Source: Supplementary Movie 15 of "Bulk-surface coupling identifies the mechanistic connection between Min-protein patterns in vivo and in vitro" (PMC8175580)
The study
The authors put purified E. coli MinD and MinE, with ATP, into wide, flat microchambers whose inner walls carry supported lipid bilayers. There are no cells. The proteins cycle between the solution (bulk) and the membrane. Chamber height (2 to 57 µm) and the MinE:MinD ratio (0.5 to 3, MinD kept at 1 µM) were varied, and each combination was repeated.

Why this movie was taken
It belongs to the repeated experiments done at the same parameters. Spinning-disk fluorescence at the membrane; MinD-Cy3 is shown in green and MinE-Cy5 in red, so overlap looks yellow to orange. Three square panels lie side by side, probably three recordings at one condition; the height and ratio for this movie are not given in the available text. Black panels at the end contain no image. Imaging generally began 30 min after injection, with images every 30–60 s; no clock or scale bar is visible.

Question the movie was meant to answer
What does the membrane protein distribution look like in each panel, how does it change with time, and how do the panels compare?

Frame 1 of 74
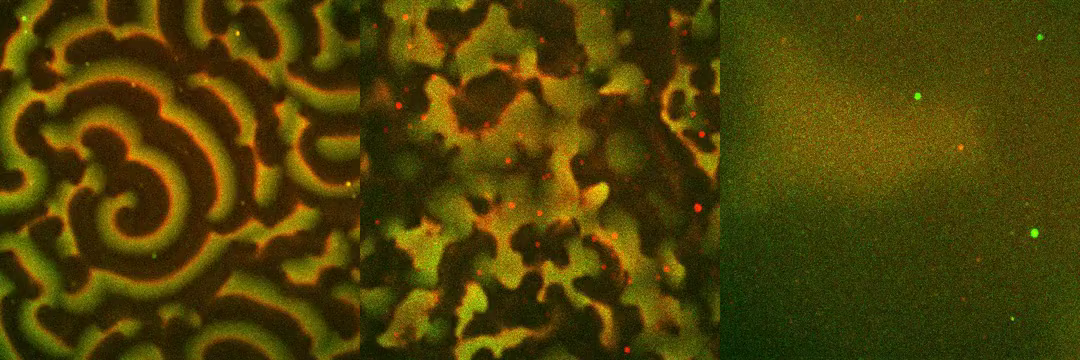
The system is a cell-free reaction between two proteins, a lipid membrane and the solution above it. MinD binds ATP, attaches to the bilayer and recruits more MinD, then MinE. MinE stimulates MinD's ATPase, so MinD detaches and must exchange ADP for ATP in the bulk before it can rebind. Chamber height sets how much protein the bulk can supply and how strongly the two facing membranes communicate through it. The experiment asks what pattern this cycle settles into, and how reproducibly.

In the left chamber the cycle is already organised into waves: MinD bands curl into a spiral amid broken arcs. Each band has a diffuse MinD-rich side and a sharp MinE-rich rim. In known Min waves MinE peaks at the rear, where it strips MinD off, so these bands probably advance toward their diffuse side; one frame cannot confirm motion. In the middle chamber, MinD and MinE share irregular, connected patches, some rimmed by MinE, beside faint MinD-rich domains that may be newly binding, suggesting less coordinated turnover. In the right chamber, the proteins are nearly uniform apart from one broad, weak, MinE-enriched zone, perhaps a phase of a large-scale oscillation, or uneven illumination. The bright puncta are probably protein aggregates.

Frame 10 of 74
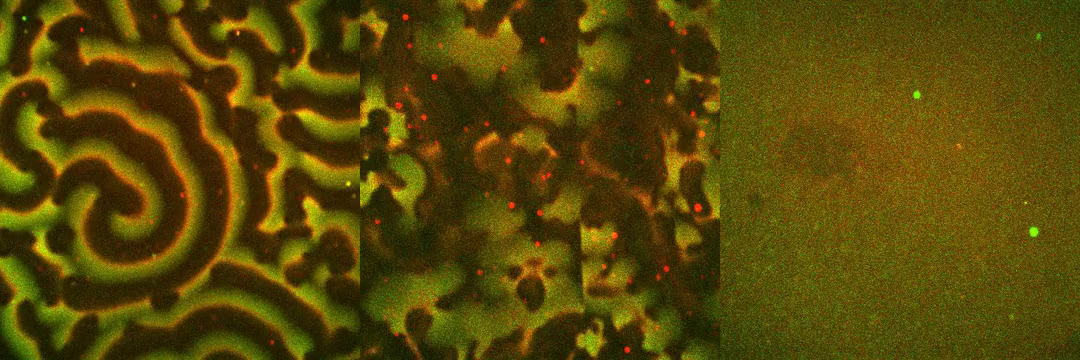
The same MinD-MinE cycle runs in all three chambers but is coordinated over different distances. In the right chamber most of the visible membrane loads and releases MinD nearly in phase. The zone that was filled at the start emptied first, leaving a ragged, MinE-tinged edge while its surroundings filled; the whole field then dimmed and refilled repeatedly, and a small depleted patch is now opening within that same zone. This rules out uneven illumination as the explanation for that zone and suggests that release keeps starting there and spreading outward. Bulk exchange probably synchronises the rest.

In the middle chamber, the central membrane emptied, regained diffuse MinD domains, then tightened into MinE-rimmed networks that shrank to faint MinE-rich remnants, roughly a six-frame cycle. This supports the diffuse domains being new binding, with MinE eroding them from their edges. Turnover is therefore cyclic, though neighbouring regions differ in phase; straight seams are probably tiles imaged at different times.

The left spiral persists about the same centre while nearby arcs break and reconnect. If MinD binding leads and MinE release trails, as the diffuse middle-chamber domains suggest, each band moves more than half the band spacing between frames, about 0.65 falling to 0.55 of it. Single arms therefore cannot be followed by eye, and the core's changing outline mostly shows different phases of its rotation.

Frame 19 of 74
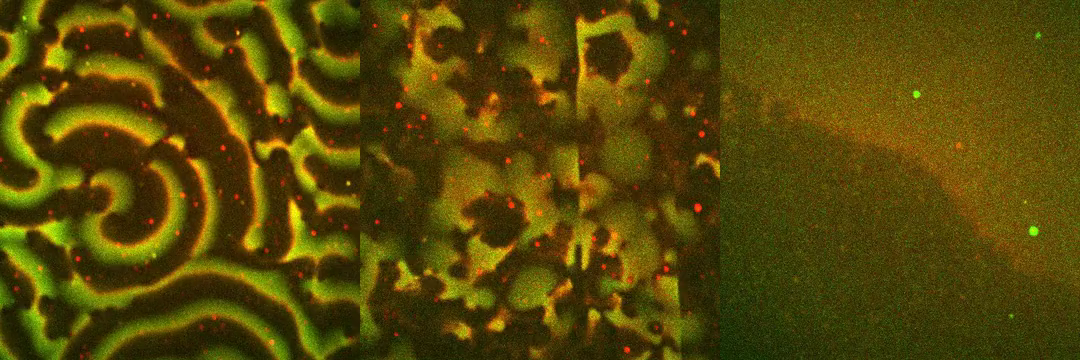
MinE is now clearing MinD from within established domains as well as at their edges, which adds to my earlier account. In the middle chamber, the shared network thinned to faint MinE-rich remnants. A smooth, rounded MinD domain then formed on nearby empty membrane; a MinE-rimmed hole opened inside it and widened while its diffuse outer margin spread. MinD probably recruits more MinD at that margin, while MinE accumulates on the older membrane behind it and triggers hydrolysis and release. Neighbouring patches do this at different phases.

In the right chamber, a MinE-tinged front separates filled from emptied membrane. This state recurs about every third frame, with refilling between, so it is a repeated phase and not steady depletion; sparse sampling could hide a faster cycle. The sloping front shows that the oscillation is not fully synchronous.

The left spiral survives, but its arms no longer stay whole. Successive arms carried a kink beside the core, and from about frame 15 the kinks opened into gaps lined up across several arms. MinD recruitment probably fails repeatedly along that line, so the wave on one side no longer joins the wave on the other. MinE-rich puncta also multiplied on this membrane, roughly threefold since frame 10, probably as aggregates settled.

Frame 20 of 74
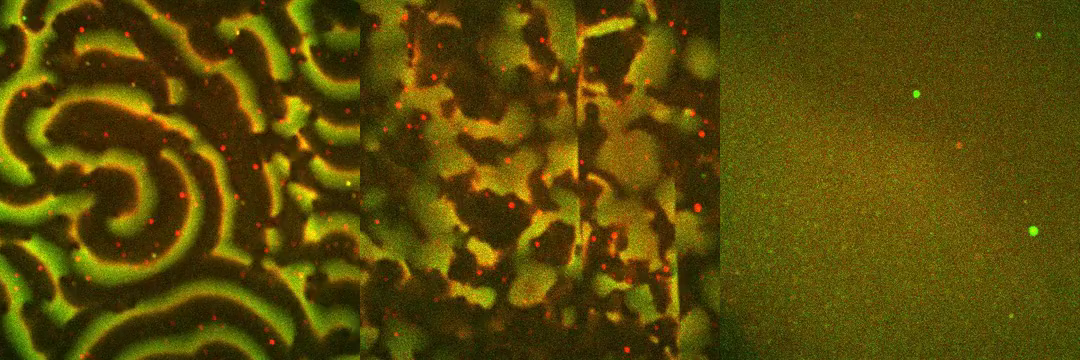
MinD binding ahead and MinE-driven release behind now appear to carry the left chamber's waves forward. Around the spiral, bands heading different ways each moved toward their diffuse MinD side by about 0.44 of the gap between bands, while the MinE-rich rim trailed. This supports the direction inferred at the start, and the step has shortened steadily from about two-thirds of a gap in the first frames, with little change in band spacing, so the cycle has probably slowed. The hooked core now stands apart from its lower arm, but this need not be a new break: an open and a closed core have alternated in recent frames, as expected if it turns nearly half a revolution per frame. The hook also meets the arc to its left, and the arc above now spans much of an earlier gap, so newly recruited MinD can bridge membrane where arms had failed.

In the middle chamber, MinE-edged clearings widened and cut through their surrounding domains, leaving a more ragged network there. Total membrane MinD still rose slightly because other domains were filling.

In the right chamber, the front vanished as the emptied membrane refilled and the filled side dimmed slightly. Nearly even coverage is thus a passing phase, with the two sides offset in time.

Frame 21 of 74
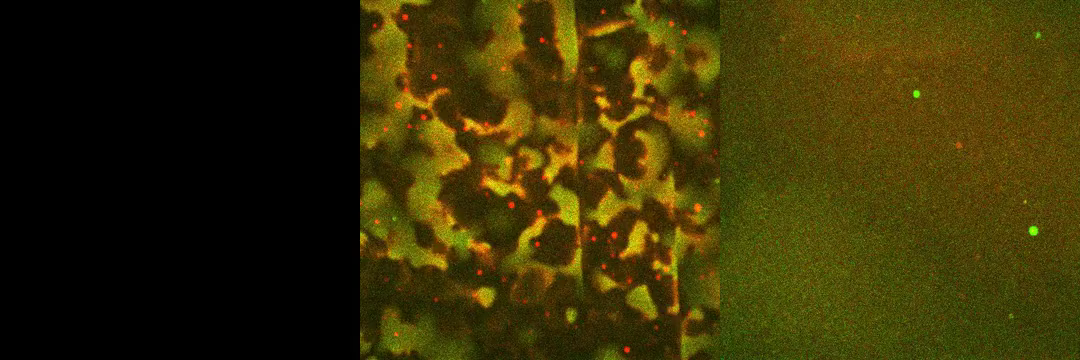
MinE-driven release and MinD binding are nearly balanced across the middle chamber's membrane, whose total MinD has barely changed since the last frame, but they act at different sites. To the right of the central seam, a rounded domain that had been solid now has a dark clearing cut into it, leaving a MinE-rimmed, curled remnant. Nearby, a compact MinD domain has faded to a faint MinE-tinged patch. Elsewhere, diffuse MinD has appeared on emptied membrane, notably toward the upper and lower left. Loading and release therefore still coexist at different phases. The curl could seed a small rotating wave, but one interval cannot show that.

In the right chamber, near-uniform coverage has again given way to two phases: one side is more MinE-tinged while the opposite side is relatively MinD-rich. The broad, soft transition suggests a gradual phase offset more than a sharp front; MinE probably dominates where release is about to begin.

The left recording has ended: even its fixed puncta are gone, so the blank is missing data, not wave collapse. Its spiral was intact when last seen, though its arms were broken.

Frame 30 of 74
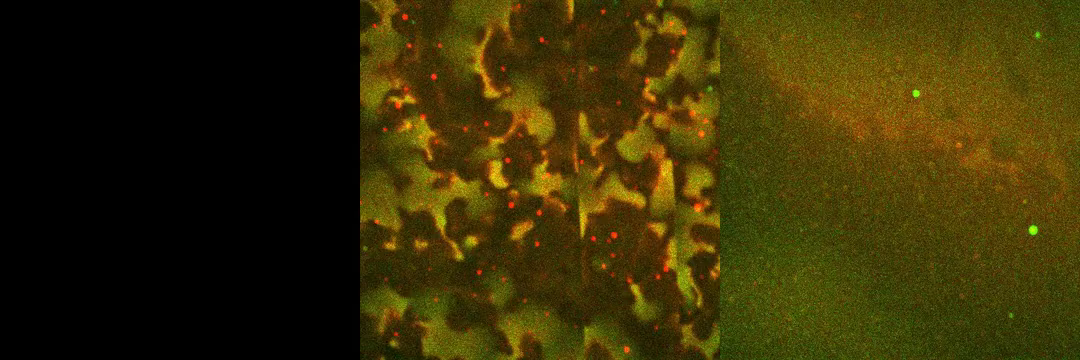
Both remaining chambers keep cycling without settling. In the middle chamber, MinD loading and MinE-driven release cycle locally. Left of the seam, one compact domain shrank to a MinE-rich remnant and vanished, while a neighbour spread and developed a MinE-rimmed hole. MinD later covered much of this area, then receded to a thin MinE-rich arc with a diffuse MinD head, resembling the one seen at the start of the interval. In the latest step the head advanced as the arc behind it thinned and frayed, again suggesting recruitment ahead and hydrolysis behind. The curl I flagged as a possible rotating wave did not persist recognisably.

In the right chamber, a sharp MinE-edged front crossed the field mid-interval, and a MinE-enriched band now lies along a similar diagonal, with MinD returning behind it. Clearance probably starts at the lower-left corner and sweeps across. Under that ordering, successive frames skip much of a cycle, so the three-frame recurrence may be undersampling of a faster oscillation.

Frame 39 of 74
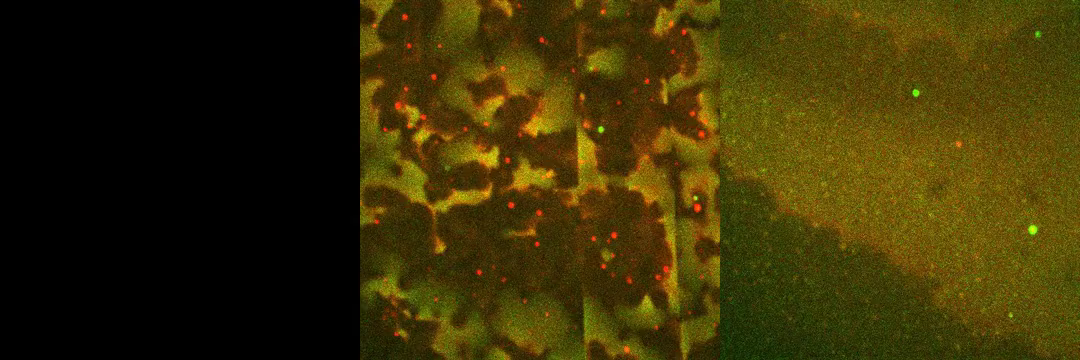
In the middle chamber, MinD and MinE now form expanding rings that run into each other. After the central membrane emptied, rounded MinD domains appeared above and below it, right of the seam. Each opened a MinE-rimmed hole while its outer margin spread into empty membrane. As the margins met, MinD recruitment had nowhere left to advance, while MinE-driven release continued from both holes. The current frame shows the result: two cleared areas separated by a narrow MinD-MinE bridge. Some networks I described as tightened domains may therefore be collision zones between opposing fronts.

In the right chamber, an old front lingers along the top while a new cleared area opens at the lower left, so this is a very long travelling wave, not near-synchronous oscillation. Every third frame the front lies closer to that corner. Because MinE enriches the filled side and MinD returns gradually behind, this backward drift is probably stroboscopic. With MinD binding before MinE at each site, the membrane passes about 0.6 of a cycle per frame, so three frames fall short of two full cycles and one cycle lasts about 1.6 frames, while the real fronts sweep toward the upper right. Earlier in the recording three frames slightly exceeded two cycles, so turnover here has probably slowed.

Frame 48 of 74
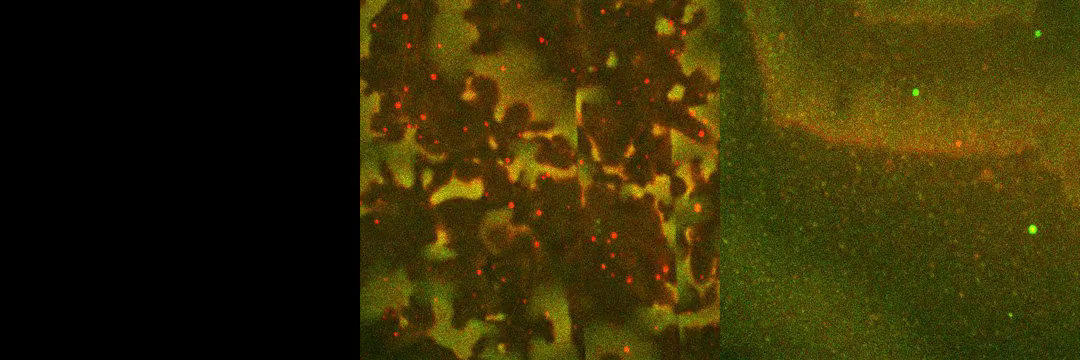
MinD and MinE completed roughly another turnover cycle in the middle chamber. The network around the seam thinned to MinE-rich remnants and its membrane emptied. A rounded MinD domain to its upper right then spread toward domains growing below, while MinE-driven clearing widened behind it. Where they converged, MinD narrowed into MinE-rich, V-shaped strands that are now breaking up, supporting colliding fronts as a source of the networks. Network to network took about eight to nine frames here, against about six near the start, so turnover has slowed. Lower down, an isolated solid domain became a MinE-rich ring within one frame.

In the right chamber, every-third-frame positions again drift backward toward the lower left, while every fifth frame now looks nearly the same; both fit about three real cycles in five frames. The initially diagonal front has become bent, enclosing MinD-filled membrane from the left and below. A second MinE-rich front lies close above it; fronts bunch near the top, probably because the wave slows there.

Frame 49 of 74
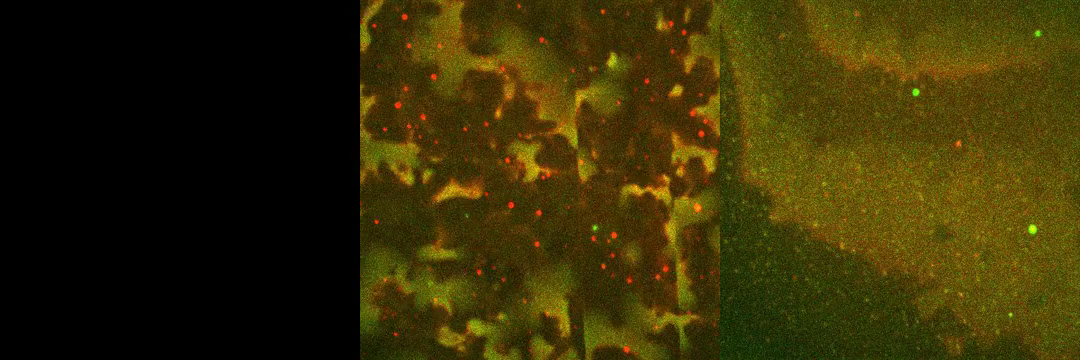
In the right chamber, MinD has reloaded most of the membrane that was depleted one frame ago, while MinE-associated release has begun again from the lower left. The bent front's two-limbed shape reappears farther toward the upper right, with a dimmer zone behind it and a ragged, MinE-tinged edge following. The old front probably advanced about 0.6 of a cycle in this one frame: placing the last five frames in order of front position gives an even sequence only with that step. It covers less than half the distance to the new front because fronts slow and bunch toward the top. That fits the upper-right sweep and a cycle of about 1.7 frames, though extra whole cycles between frames remain possible. A small dark spot in the refilled membrane may be an early local release site; similar spots opened elsewhere in earlier fillings, which makes one fixed bilayer defect less likely.

In the middle chamber, the V-shaped strands have mostly disappeared, and the isolated MinE-rich ring has vanished, completing its release within one frame. Diffuse MinD is spreading near the seam and lower down, so binding is already restarting while older remnants clear.

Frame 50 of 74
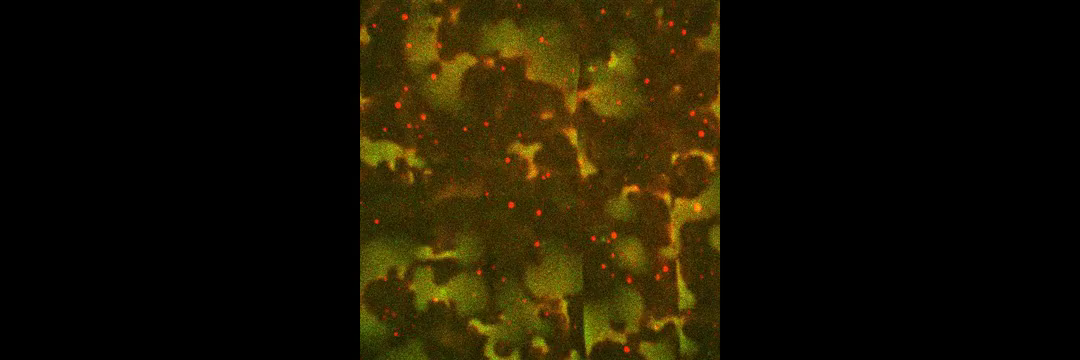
MinD loading is now outpacing release in several parts of the middle chamber, although total membrane MinD is near its lowest for this cycle. Below the centre, the faint MinD haze of one frame ago has become smooth, rounded domains on both sides of the seam, and another has filled membrane just right of the seam higher up. Their soft margins and weak MinE signal suggest young domains, where MinD recruits more MinD before enough MinE accumulates to trigger release. Older membrane is meanwhile clearing: a MinE-rich remnant left of centre has faded almost completely, and thin MinE-rich strands persist on the right, one now curving around a cleared patch. Binding therefore restarts at several separate sites while other areas finish releasing, so this membrane still lacks a common phase.

The right recording has ended, with even its fixed puncta gone, so the blank is missing data and not global detachment. Its long wave was still cycling when last seen.

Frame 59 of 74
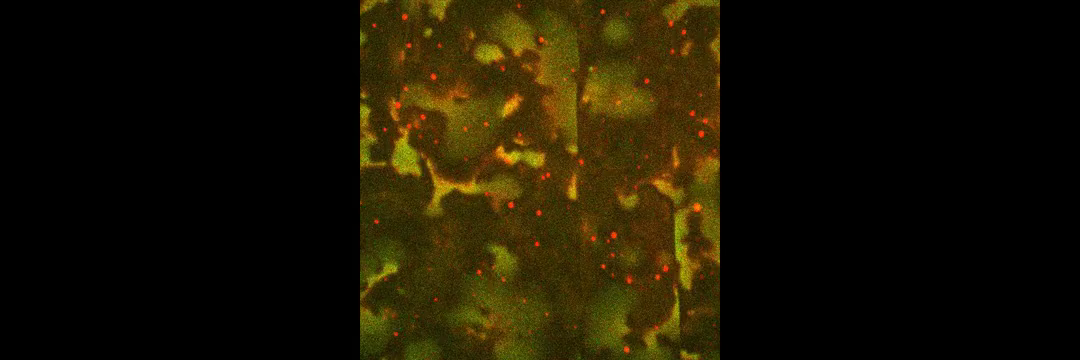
In the middle chamber, MinD and MinE completed another load-and-release cycle, with neighbouring regions taking turns. A MinD domain spread down from above into the empty central membrane while the young lower domains sent fronts upward. MinE-driven clearing followed both, so the proteins narrowed where the fronts met to a MinE-rich network, now mostly a three-armed remnant. Some facing margins stayed separated by a thin dark gap, perhaps because converging domains deplete local MinD or because that membrane cannot yet rebind it.

MinD also re-entered a clearing left of the seam: a hooked strand at its upper edge grew a diffuse head, which spread inward until a soft domain filled much of the hole. A broken front can therefore curl back and start the next round, a brief rotating-wave-like motion.

The lower membrane passed from domains through networks to near-empty, and is reloading after about nine frames. The cycle was about six frames near the start, so turnover has lengthened by roughly half.

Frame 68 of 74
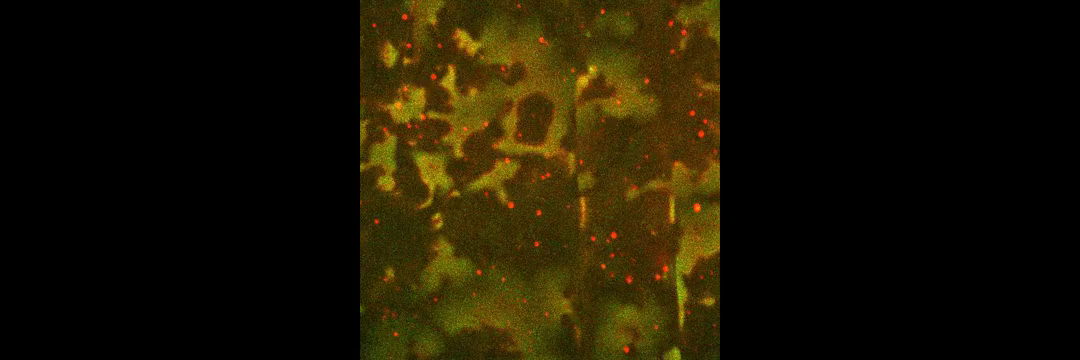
In the middle chamber, the only one still recorded, MinD and MinE completed another turnover cycle. The young lower domains spread upward while MinE-driven holes opened behind their margins. Right of the seam, a MinD front moved down to meet them, with its upper, older edge scalloped and MinE-rimmed. A thin dark gap first separated the fronts, then they joined into a MinE-edged bridge that broke down to scattered remnants within about two frames. That gap was therefore only temporary, so it may have been membrane not yet reached rather than membrane unable to rebind MinD.

Left of the seam, a diffuse new domain merged with the arriving fronts. A clearing then opened inside it and roughly doubled in width in the last step, leaving a MinE-edged polygon. Its lower wall is thinning to a strand, probably because MinE is releasing MinD from both sides.

The lower membrane has emptied and is reloading again, which supports the eight-to-nine-frame cycle. The cycle recurs, but the domain shapes do not repeat exactly.

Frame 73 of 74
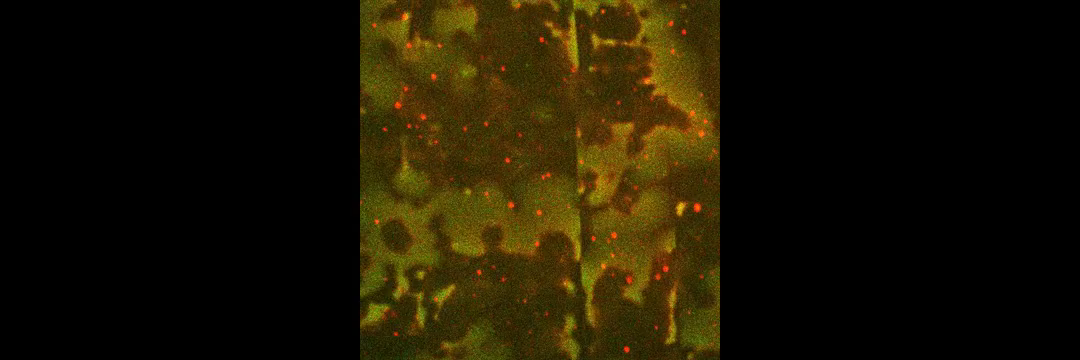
MinD loading and MinE-driven release have swapped places in the middle chamber: the upper-central membrane emptied while the lower membrane filled and sent a front into it. As predicted, the polygon's lower wall thinned and broke within about two frames, merging its hole with the clearing below. The leftover network shrank to a MinE-rich patch, then strands, then nothing by the current frame.

The lower domains opened MinE-rimmed holes first, which merged into a wide clearing, while their soft upper margin kept advancing. The result is a broad MinD band with a diffuse front and a ragged rear. In the last step, a rounded hole opened inside the band and bites appeared along its rear, probably where MinE crossed a local threshold for release.

Right of the seam, a front spread downward, leaving finger-like remnants that MinE eroded, and now nears the rising one. Faint MinD is already returning at the upper left, so the cycle continues without a common phase or fixed pattern.

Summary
MinD binds the bilayer with ATP and recruits more MinD, then MinE. MinE triggers hydrolysis and release, and the bulk recharges and returns MinD. Times are frame numbers; at the stated 30–60 s spacing, unconfirmed here, the movie would span about 36–73 min. Left and right periods are the shortest that fit, because both chambers are sparsely sampled.

- Left (frames 1–20): MinD and MinE formed spiral and arc waves that advanced toward their diffuse MinD side, with MinE trailing. The per-frame advance fell from about two-thirds to 0.44 of the band spacing, so the cycle lengthened from about 1.5 to 2.3 frames. The spiral survived, but from about frame 15 its arms broke along one line beside the core.
- Middle (frames 1–73): MinD domains spread, developed MinE-rimmed holes, collided into networks and cleared, without a common phase. The local cycle lengthened from about six frames early on to about nine.
- Right (frames 1–49): MinD and MinE first cleared outward from one zone, then formed a very long wave, probably sweeping from lower left to upper right. Its cycle lengthened from about 1.4 to 1.7 frames; the apparent three-frame recurrence is two real cycles.

Blank panels mark the ends of recordings, not pattern collapse.

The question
The movie answers this partly. The distributions clearly differ: spiral and arc bands on the left (frames 1, 20), irregular domains and networks in the middle (1, 20, 39, 50, 73), and near-uniform coverage alternating with broad fronts on the right (20, 39, 48–49). All three are dynamic and slow with time, and none visibly changed into another panel's pattern. If conditions were truly identical, the same MinD-MinE cycle can be organised over very different distances in repeated chambers. However, the shared height and ratio are not confirmed, frame intervals may differ between panels, three recordings cannot give frequencies, and the durations differ. The movie cannot show whether starting history, small composition differences or membrane quality caused the divergence.

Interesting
1. Collisions may build networks. Middle-chamber fronts met and left thin MinE-rich bridges that broke up (frames 39, 48, 68). Opposing fronts may exhaust bindable membrane while MinE clears both sides. Confidence: moderate. Test: image faster and count how many networks begin as collisions.

2. The cycle slows in every chamber. Turnover lengthened by about half in the middle and left chambers and by about a fifth on the right, yet middle domains barely coarsened: their correlation length rose by less than a tenth. Falling ATP, loss of active protein or bleaching damage could each slow turnover; MinE-rich puncta multiplied on the left and in the middle, which fits protein loss. Confidence: high for slowing in the middle, moderate elsewhere, low for cause. Test: add ATP regeneration, as in related Min flow-cell work (PMC9883515), and compare low-light controls.

3. Right-chamber fronts are ragged and uneven. The very long wave bent, and fronts moved in shorter steps near the top, where they bunched (frames 39, 48–49). Local membrane differences or uneven bulk supply could alter front speed. Confidence: moderate for shape, low for cause. Test: image every few seconds over a wider field, then map lipid mobility by photobleaching.

